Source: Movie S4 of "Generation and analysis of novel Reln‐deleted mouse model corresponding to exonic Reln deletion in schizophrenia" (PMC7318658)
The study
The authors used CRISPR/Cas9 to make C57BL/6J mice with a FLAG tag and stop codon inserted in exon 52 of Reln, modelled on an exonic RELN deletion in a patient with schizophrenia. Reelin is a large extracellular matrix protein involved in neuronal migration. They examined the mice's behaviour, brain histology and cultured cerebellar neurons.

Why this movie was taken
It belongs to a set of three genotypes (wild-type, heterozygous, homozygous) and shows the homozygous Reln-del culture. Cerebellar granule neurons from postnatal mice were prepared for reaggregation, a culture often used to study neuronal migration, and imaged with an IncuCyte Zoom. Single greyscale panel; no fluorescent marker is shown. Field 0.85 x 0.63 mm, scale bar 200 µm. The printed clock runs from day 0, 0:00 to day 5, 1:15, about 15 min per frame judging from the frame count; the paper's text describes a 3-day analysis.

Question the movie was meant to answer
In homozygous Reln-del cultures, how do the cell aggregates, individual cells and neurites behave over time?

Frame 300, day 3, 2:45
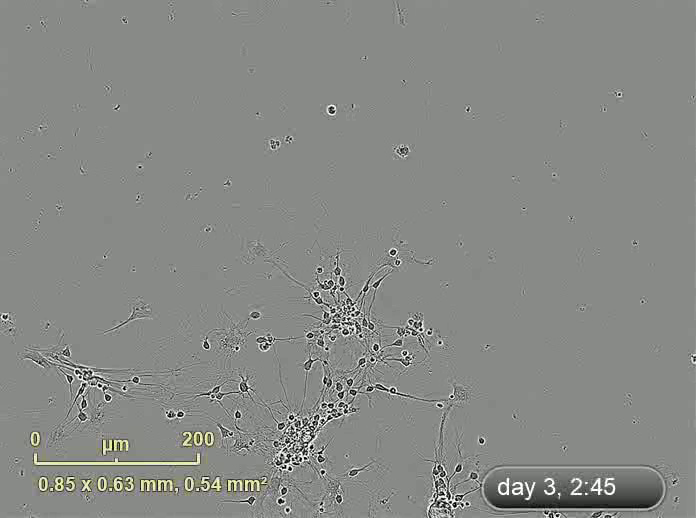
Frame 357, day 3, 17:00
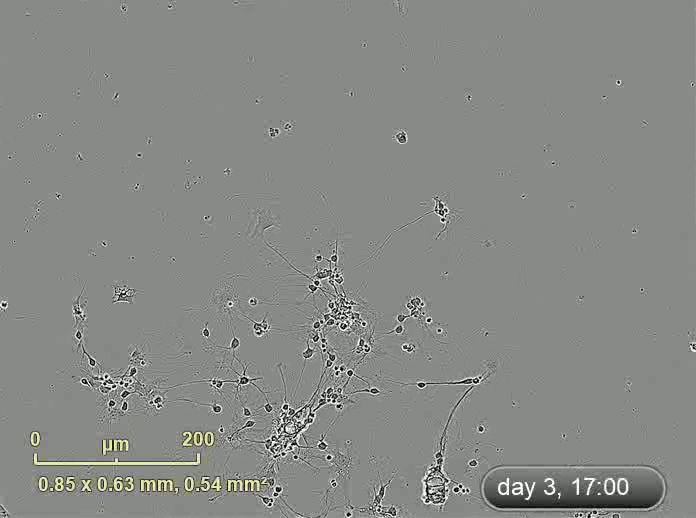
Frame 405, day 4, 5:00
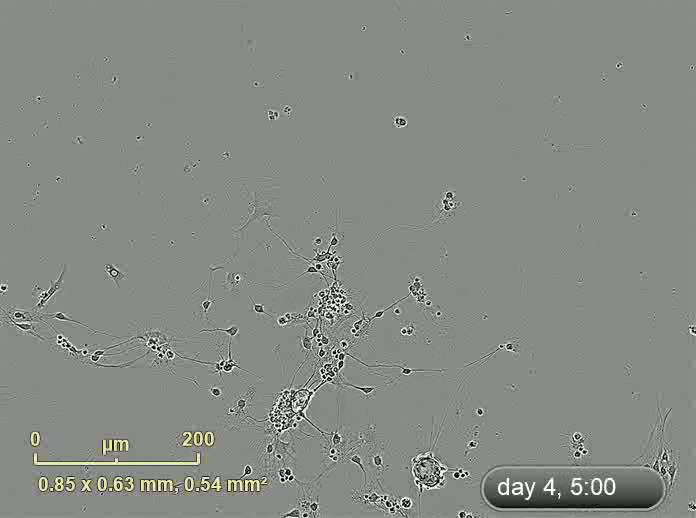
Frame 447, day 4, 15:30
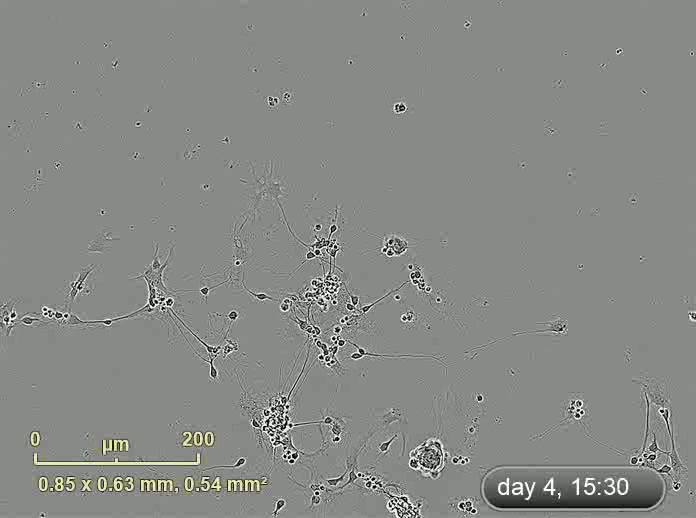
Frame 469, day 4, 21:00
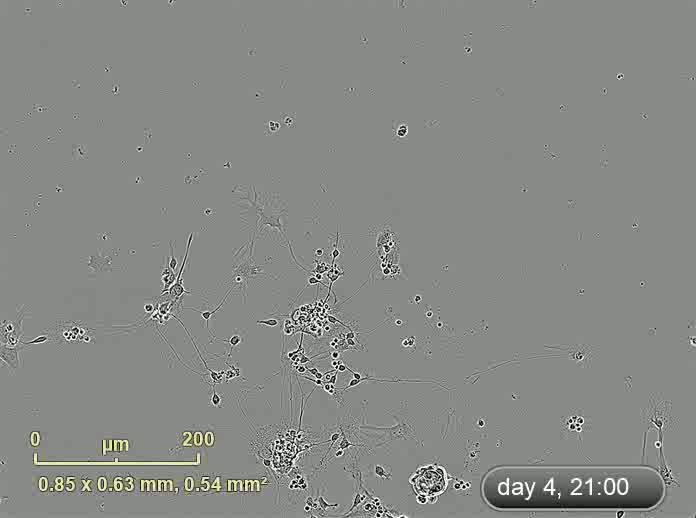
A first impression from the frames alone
A cluster of somata leaves the upper clump, reverses and merges with another group, apparently carried by a spread cell. Seen: somata at the upper clump's outer edge gather into a satellite that goes roughly 70 µm beyond the earlier tip. It stalls for most of a day, then turns back as a unit (about frames 426-440, roughly 20 µm/h), shows a broad lamella or fringe, and fuses with part of the side group (about frames 462-472). Known: granule neurons usually migrate singly, along neurites or glia. Inference: a motile, probably glial, cell ferries attached neurons, so aggregate displacement here could be passive transport. A standard migration-distance readout would then mix carrier motility with neuronal migration. The carrier's identity is unproven.

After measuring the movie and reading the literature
Flat cell may haul nerve-cell bodies backwards
In a five-day movie of cerebellar cells from mice lacking reelin, one group of at least three nerve-cell-like bodies that had crawled out of a clump was later swept about 100 micrometres away again as a block beside a flattened cell, and was then joined by cells from a neighbouring group.

The limits come first. This is one clear event in one unlabelled culture. What the flat cell is, whether its cargo was alive and what supplied the force cannot be tested here, and my one test of a rival force, the shape of the visible tether, was inconclusive.

What is seen is two behaviours that the first reader joined together. After correcting heavy stage jitter with static debris, the outward leg looks like ordinary granule-neuron migration: two cell bodies at a ruffled tip, with two bipolar cell bodies following along fine processes and catching up only by frame 345. Nothing needs to carry them. The group reaches about 79 µm past its earlier tip, then makes little net progress for 17 hours.

The return leg differs. From frame 428 to 447 the group moves at 21 µm/h. All three cell bodies that I could link moved 99-108 µm and kept their spacing, with standard deviations of 0.8-2.3 µm, while the trio turned by roughly 50 degrees. Spacing was not perfectly fixed: one pair ranged from 12 to 22 µm. Beside them a sheet resolves into a flat cell body, rounds up at frame 448 and re-spreads at once. At frames 452-461, earlier than the reader said, bodies from the side group move onto it.

A spread non-neuronal cell moving these bodies is the explanation I favour, at about 0.55. Several results count against certainty. The sheet trails rather than leads. The process leading back to the clump looks arched while the group moves, but its measured bow did not grow in absolute terms and was already present when motion began, so pulling is not excluded. Of three flat cells examined, two moved with bodies attached, including a possible second carrier at left (about 143 µm in 8.5 h, cargo spacing not measurable), and one without cargo hardly moved. The cargo may also have been dying: astrocytes gather dead cells in culture, although in that report they did not migrate (PMC3312890).

Nothing here bears on reelin. The other two movies end before this stage and hold far larger aggregates. The paper does not describe the event in the parts I read; its figure stops at day 3, 0:00, and no homozygous migration distance was measured. The Fig. S1 images could not be opened. Glial, neuronal and viability stains at the end of such a movie, and glia-depleted cultures, would decide it.

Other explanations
R1: Neurite or other process pulls the group (0.25). For: a nearly straight process points along the motion at f424-426; absolute bow does not grow later; a retraction fibre releases on the far side. Against: process looks arched from f431 while the group moves on; does not explain the later rounding and gathering.
R2: Neurons move together by their own effort, the flat area being merged growth cones (0.15). For: the earlier fringe looks like growth cones; granule-cell chains are known. Against: flat granular cell body at f440-446, rounding at f448, no neurite-led reordering of the three bodies.
R3: The flat cell is collecting dying cells, as astrocytes gather corpses. Compatible with a carrier but changes the cargo (about 0.4 within it). For: late bodies are small, round and lack clear neurites; one body rounds at f333. Against: bodies in the group were bipolar and migrating at f300-330.
R4: Drift, refocus or splicing (under 0.03): registered to debris; the only near-duplicate frames are the last pair.
R5: The f448 rounding is mitosis. Re-spreads in one or two frames without clear daughters; unlikely, not excluded.

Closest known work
Nearest, opened at passages: PMC3312890, injured cortical cultures: astrocyte processes adhere to dead cells and gather them to the cell body. Same: a flat cell collects adherent round bodies. Different: the authors say those astrocytes did not migrate, and the cargo was dead. Left as new: one event in which flat cell and attached bodies shift about 100 µm together, cargo viability unknown.
PMC8129100, opened at passages: neuron-astrocyte 3D cultures cluster and sort; bulk displacement and modelling, no single carrier in what I read.
PMC2766073, abstract opening only: zebrafish granule cells migrate in glia-independent chains; bears on the outbound leg and R2.
PMC7318658, source, opened: not reported.
Eight searches found no single motile glial cell carrying granule neurons. The search covers titles and abstracts of open papers, so older cerebellar microculture work is unchecked.

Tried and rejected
Drift correction without added noise failed in flat regions, replaced; a check returned nothing. Automatic soma linking was unreliable, because peaks merge and lamella texture is detected, so linking is by hand from peak lists and some C positions are uncertain. Cargo spacing for the left flat cell: not measurable at this resolution. Tether bowing as evidence against pulling: withdrawn as a quantitative argument. 'Leaves as a satellite unit': rejected for the outbound leg. Merger at f462-472: moved to f452-461. 'Most of a neighbouring group' joining: withdrawn, not counted. WT/het absence: not used as evidence of a reelin effect.

